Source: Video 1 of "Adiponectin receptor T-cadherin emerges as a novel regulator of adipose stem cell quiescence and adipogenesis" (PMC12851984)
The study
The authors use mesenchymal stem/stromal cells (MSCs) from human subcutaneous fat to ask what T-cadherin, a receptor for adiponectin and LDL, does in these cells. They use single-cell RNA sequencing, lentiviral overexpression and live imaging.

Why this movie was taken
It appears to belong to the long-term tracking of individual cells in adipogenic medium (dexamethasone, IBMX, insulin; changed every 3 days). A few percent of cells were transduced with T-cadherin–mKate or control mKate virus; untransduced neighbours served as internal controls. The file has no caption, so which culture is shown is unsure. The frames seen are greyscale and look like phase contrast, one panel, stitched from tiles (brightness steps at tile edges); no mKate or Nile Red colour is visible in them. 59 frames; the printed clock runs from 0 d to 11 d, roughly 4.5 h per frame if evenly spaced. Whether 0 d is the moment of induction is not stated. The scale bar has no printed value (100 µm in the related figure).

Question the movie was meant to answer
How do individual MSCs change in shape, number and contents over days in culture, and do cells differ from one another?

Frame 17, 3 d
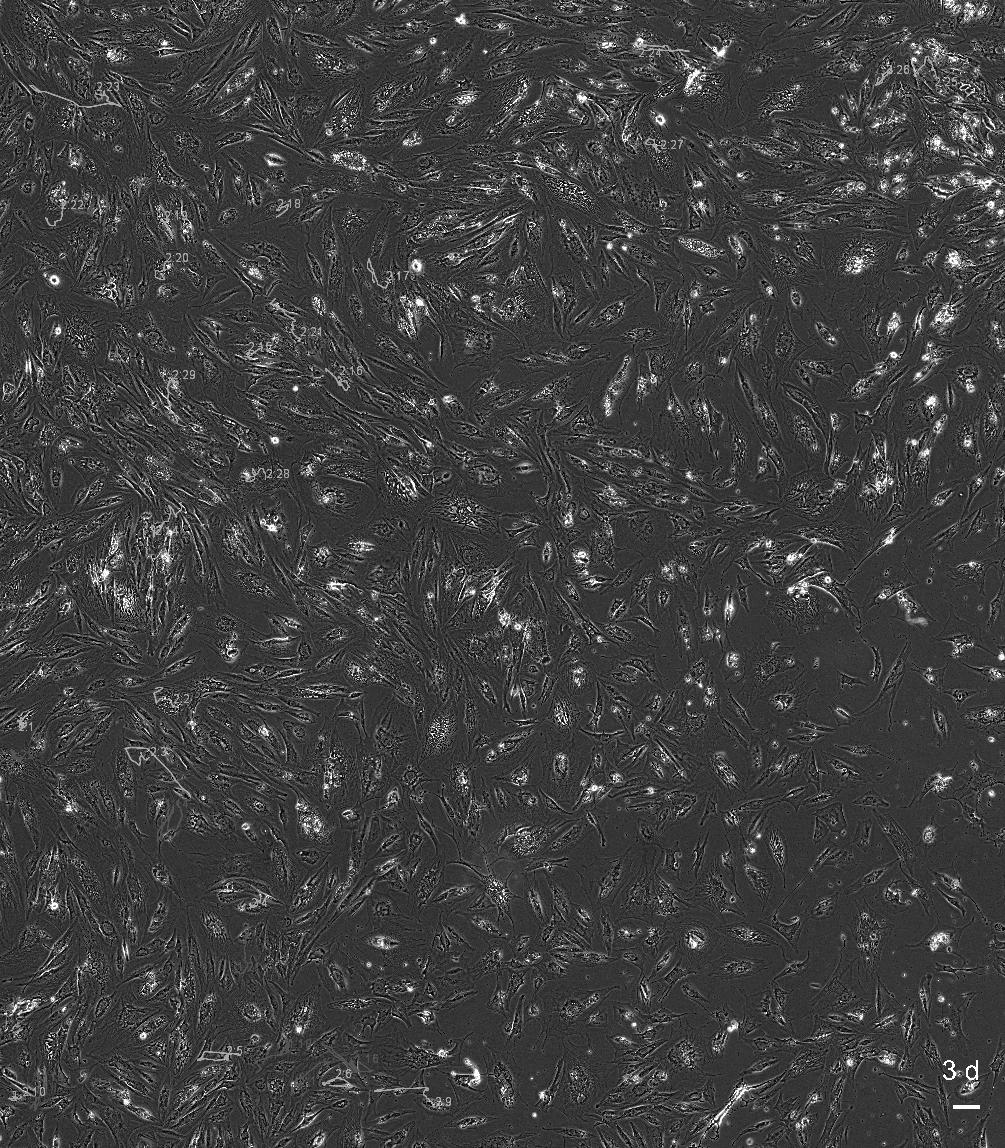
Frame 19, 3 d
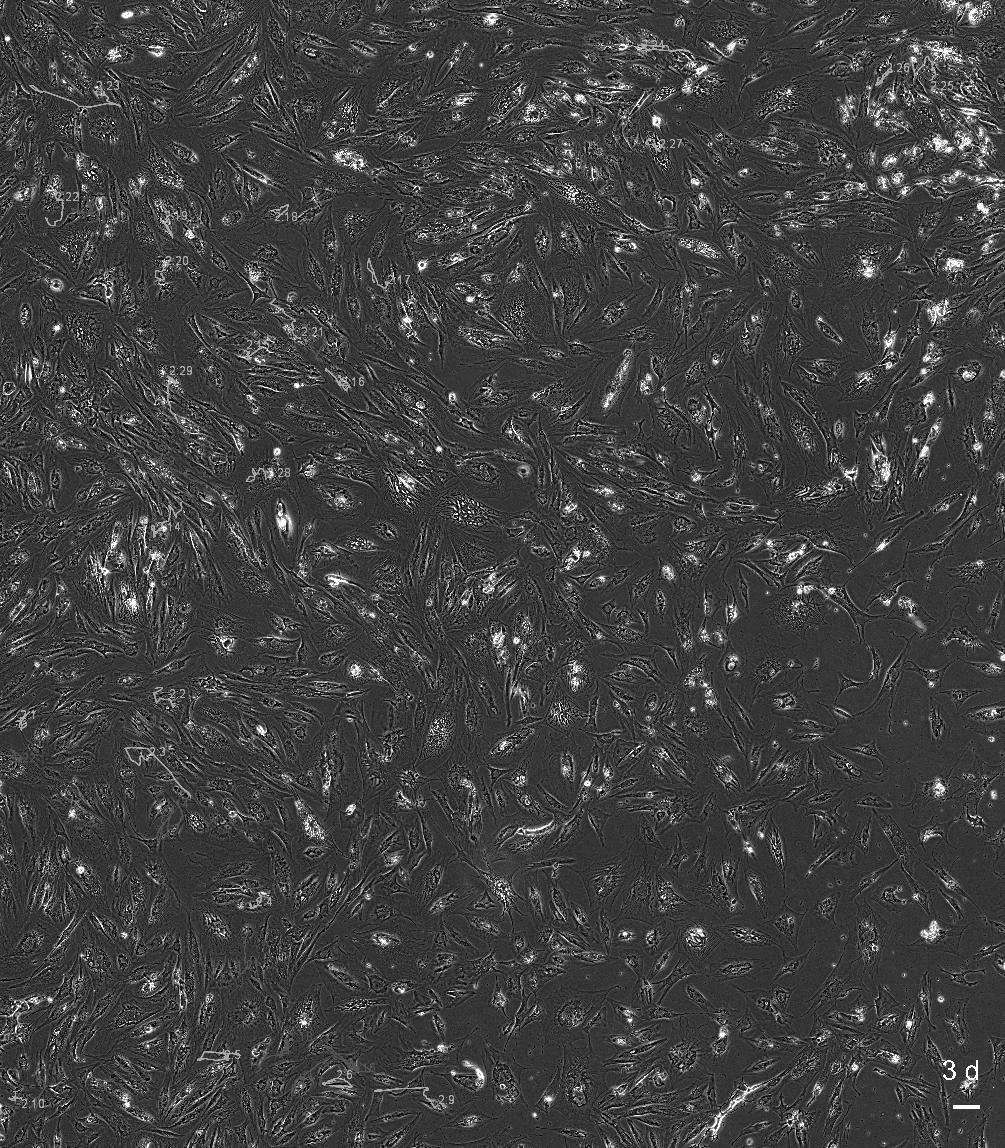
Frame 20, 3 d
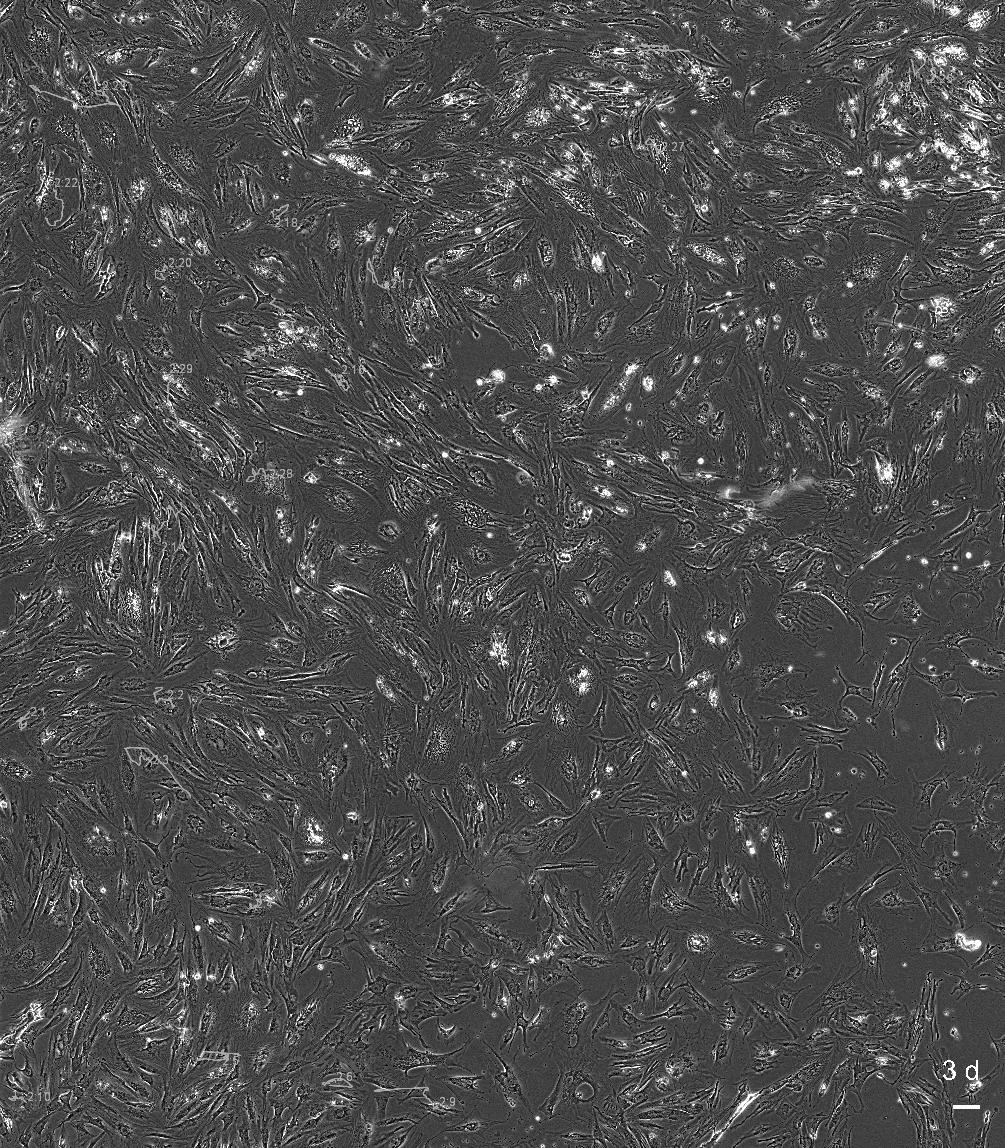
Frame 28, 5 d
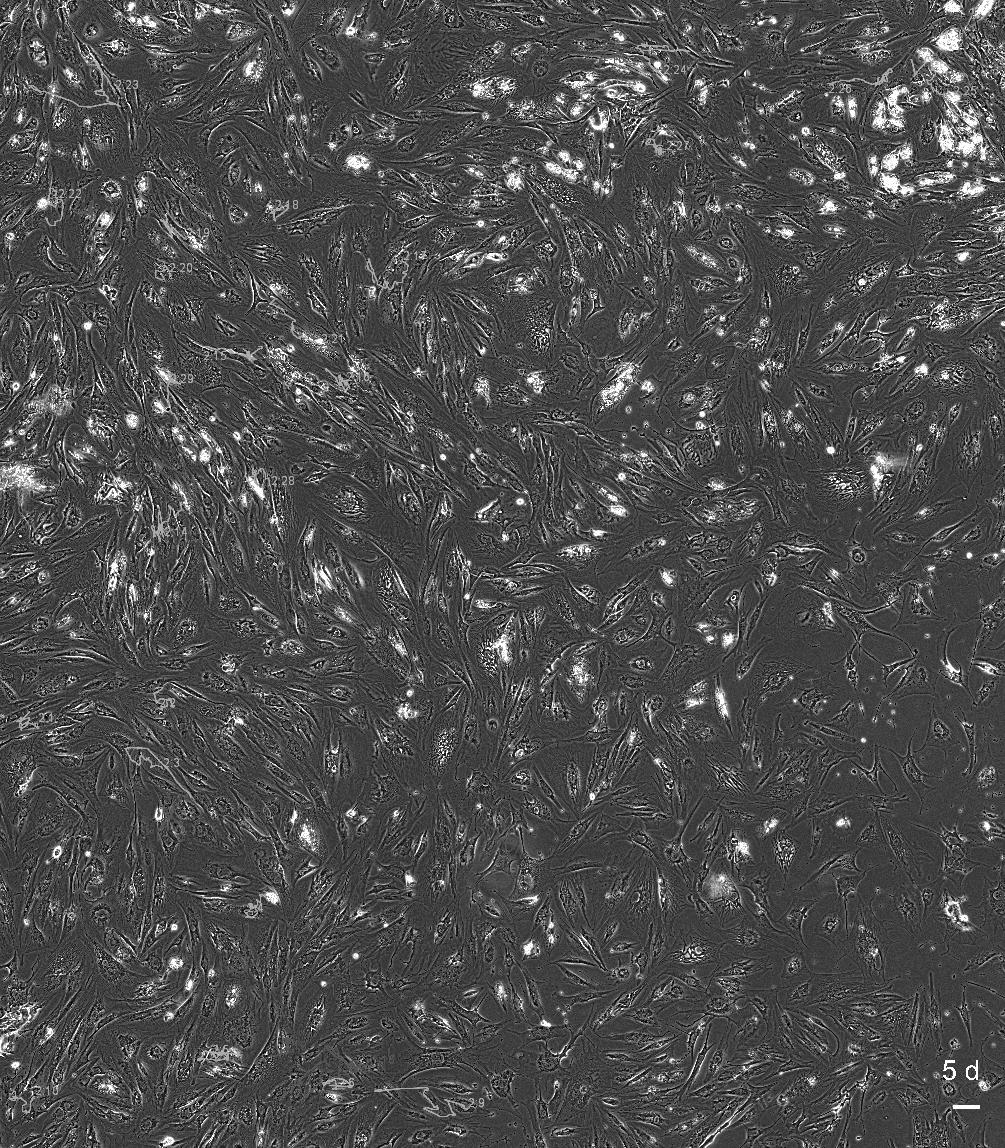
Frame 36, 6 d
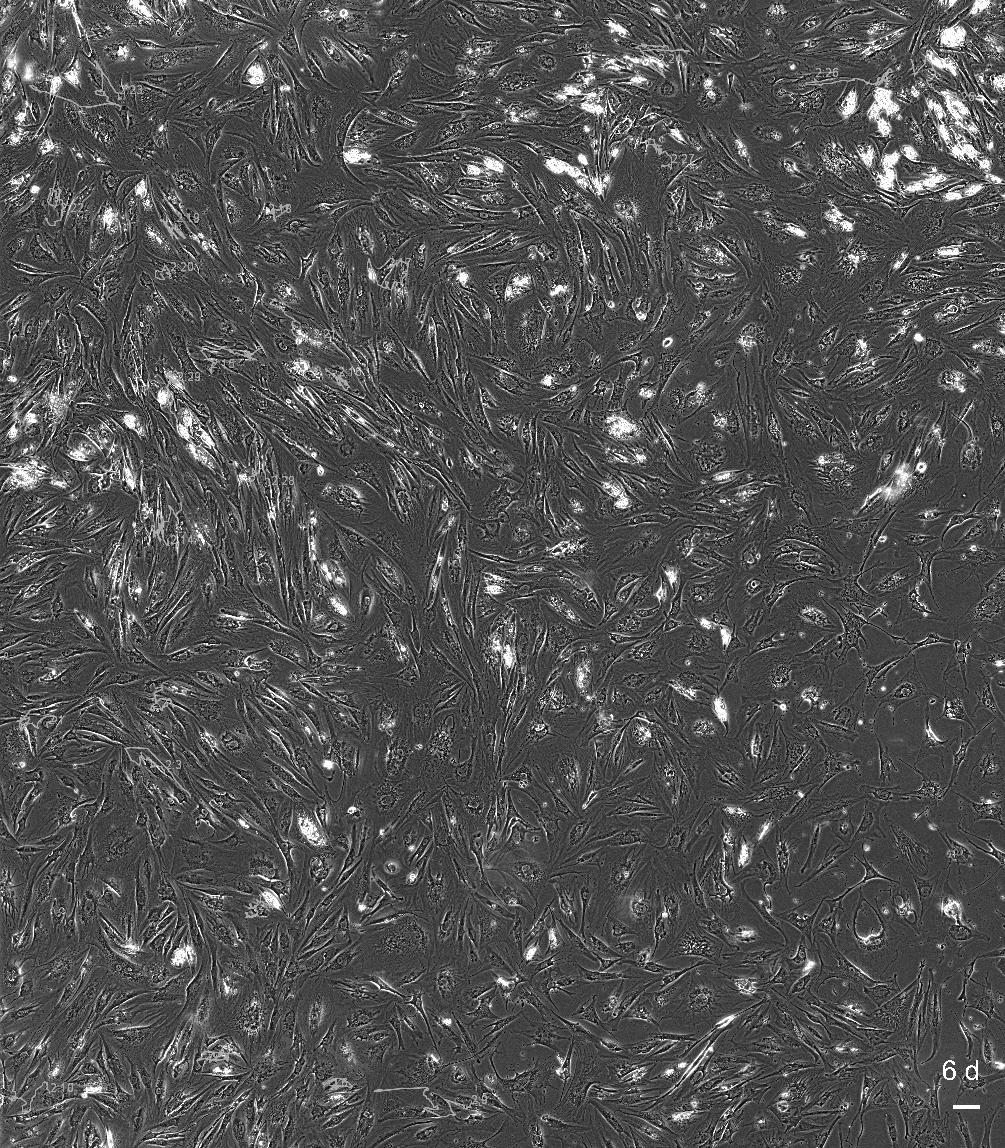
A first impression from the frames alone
Most unloaded cells shorten slowly, then re-stretch abruptly about every three days. Seen: cells become short ovals by 2 to 3 d, lengthen and align between frames 19 and 20, shorten again, then sharpen into aligned spindles at frame 36. Each jump coincides with a field and background step. The slow fall and fast recovery suggest progressive depletion or accumulation of something in the medium, relieved at feeding. Established: cAMP elevation and glucocorticoid can change stress fibres and adhesion. Inference: the culture's mechanical state may be tied to feeding rather than to differentiation stage, which would confound shape-based scoring at fixed time points. Against a simple rule, the handling near frame 54 brings no clear realignment and alignment was already rising before frame 36.

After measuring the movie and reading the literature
Feeding may restart movement in fat-forming stem cells
In one 11-day movie of one culture in probable fat-inducing medium, the cell layer rearranged faster after two of three probable medium changes and then settled over about three days, while the cell stretching first described was clear at only one of the three.

Human fat-derived stromal cells were filmed for about 11 days in what is probably adipogenic medium. The first reader saw lipid-free cells shorten slowly and then stretch abruptly about every three days, and linked this to feeding.

The decisive tests are missing: there are no feeding times, no unfed or sham-handled well, no recorded frame times and no second movie. One internal test went against the claim, because the third handling gave no lasting response.

Plate handling is marked at frames 20, 36 and 54, where background and field position step together. The Methods say medium was replaced every three days during imaging, so these are probably feedings.

The shape claim is clear at one of three steps. At 20, several cells extend and fine-scale alignment makes its largest step. But focus sharpened in the same frame and correlation length along the cell axis fell, and coarse alignment did not change significantly. At 36 a small rise continues one already under way. At 54 there is none. No shortening leads up to any of the three; the clear losses of alignment follow the start and the second handling.

The rate of rearrangement gives a clearer pattern, though I chose this measure after seeing the data. Images three frames apart become steadily more alike as cells settle, become unlike again after 20 and after 36, then settle again. Four of four quadrants and the lipid-poor areas agree. Patch displacement rises roughly 1.5- to 2.2-fold. Noise and digital blur do not reproduce it. Against it, similarity begins slipping at 34, the step 35→36 itself is not disturbed, and 54 gives only a brief dip before the layer settles further.

I judge it about even odds that fresh medium restarts movement, which fades as the medium ages. That serum stimulates motility is established; which component acts here is untested, and disturbance by handling cannot be separated from feeding. Uneven frame timing is the main technical rival: sampling is irregular in threes and the printed clock may be calculated. Bright lipid area does not grow more slowly through the cycles, weak evidence against it.

The figure for this experiment shows trajectories and lipid fate, not movement against time; Fig. 14 and the supplement add nothing on it. The nearest opened paper treats medium change as a stressor in other cells over hours. What is left as new is modest: in one culture, two of three probable feedings were followed by faster rearrangement, so movement scored at fixed times may depend on time since feeding.

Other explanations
1. Uneven acquisition intervals, about 0.2. For: similarity alternates long/mid/short in threes, so true intervals are unequal; the printed clock fits exactly uniform 4.8 h spacing and may be calculated from frame number, so it cannot settle this. Against: lipid-area growth per triplet does not fall within cycles (noisy); intervals proportional to decorrelation miss the labels by 0.20-0.39 d, valid only if the clock is real.
2. Mechanical or thermal disturbance by handling rather than new medium, about 0.15. For: cannot be separated from feeding here. Against: the faster phase lasts a day or more; handling at 54 gave only a brief dip.
3. Focus, illumination or meniscus change, about 0.1 for the rearrangement pattern (and perhaps 0.35 as a contributor to the sharpening at 20). For: high-frequency power 1.71 to 2.37 at 20, relaxing to 1.70 by 25; coarse coherence step at 20 not significant. Against: pairs wholly after handling are still dissimilar; blur does not mimic it; little focus change at 36.
4. Differentiation stage or culture ageing alone, about 0.05. For: each cycle differs, the third has no lasting reset, and slipping begins at 34. Against: two returns towards early values next to handling.

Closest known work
Nearest opened: PMC5596028 (passages) treats a medium change itself as a stressor, in four human lines read by photon emission. Same: medium change perturbs cells. Different: cell type, readout, hours not days.
PMC10720363 (opened in passages): hMSC adipogenic induction photographed on days 1-15, spindle to round/cuboidal. Same cell class; sparse time points; no feeding phase in the passages read.
PMC7402296 (passages): IBMX-treated adipose MSCs with live-cell microscopy. Same drug and cell type; neural question, no refeeding cycle in passages read.
PMC9388110 (passages): live single-cell adipogenesis with daily commitment bursts; about 24 h rhythm, commitment not movement.
Not opened: PMC6393535, PMC3313974 (cAMP/IBMX effects on MSC fate).
Left as new: only the multi-day settling and resetting of rearrangement next to medium changes in this setting. Ten searches returned no such report, but they matched only titles and abstracts. That serum and growth factors raise fibroblast motility is established knowledge.

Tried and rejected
- Regular slow-shortening then re-stretch cycle: rejected; no fall before handling, clear step at 1 of 3.
- Axial correlation length: fell at 20, against lengthening; otherwise noisy.
- Blob aspect ratio: up at 20, then stays high, no sawtooth.
- Coarse coherence: no significant step at 20.
- Digital blur as cause of the fine coherence step: rejected for simple blur only.
- Noise, blur or lipid-filled cells as cause of the similarity pattern: not supported.
- Clock test of uneven intervals: inconclusive.
- Lipid-area clock: noisy, weak; first triplet after 36 is inflated (0.398) by the handling.
- One script returned nothing and was rerun as checks.

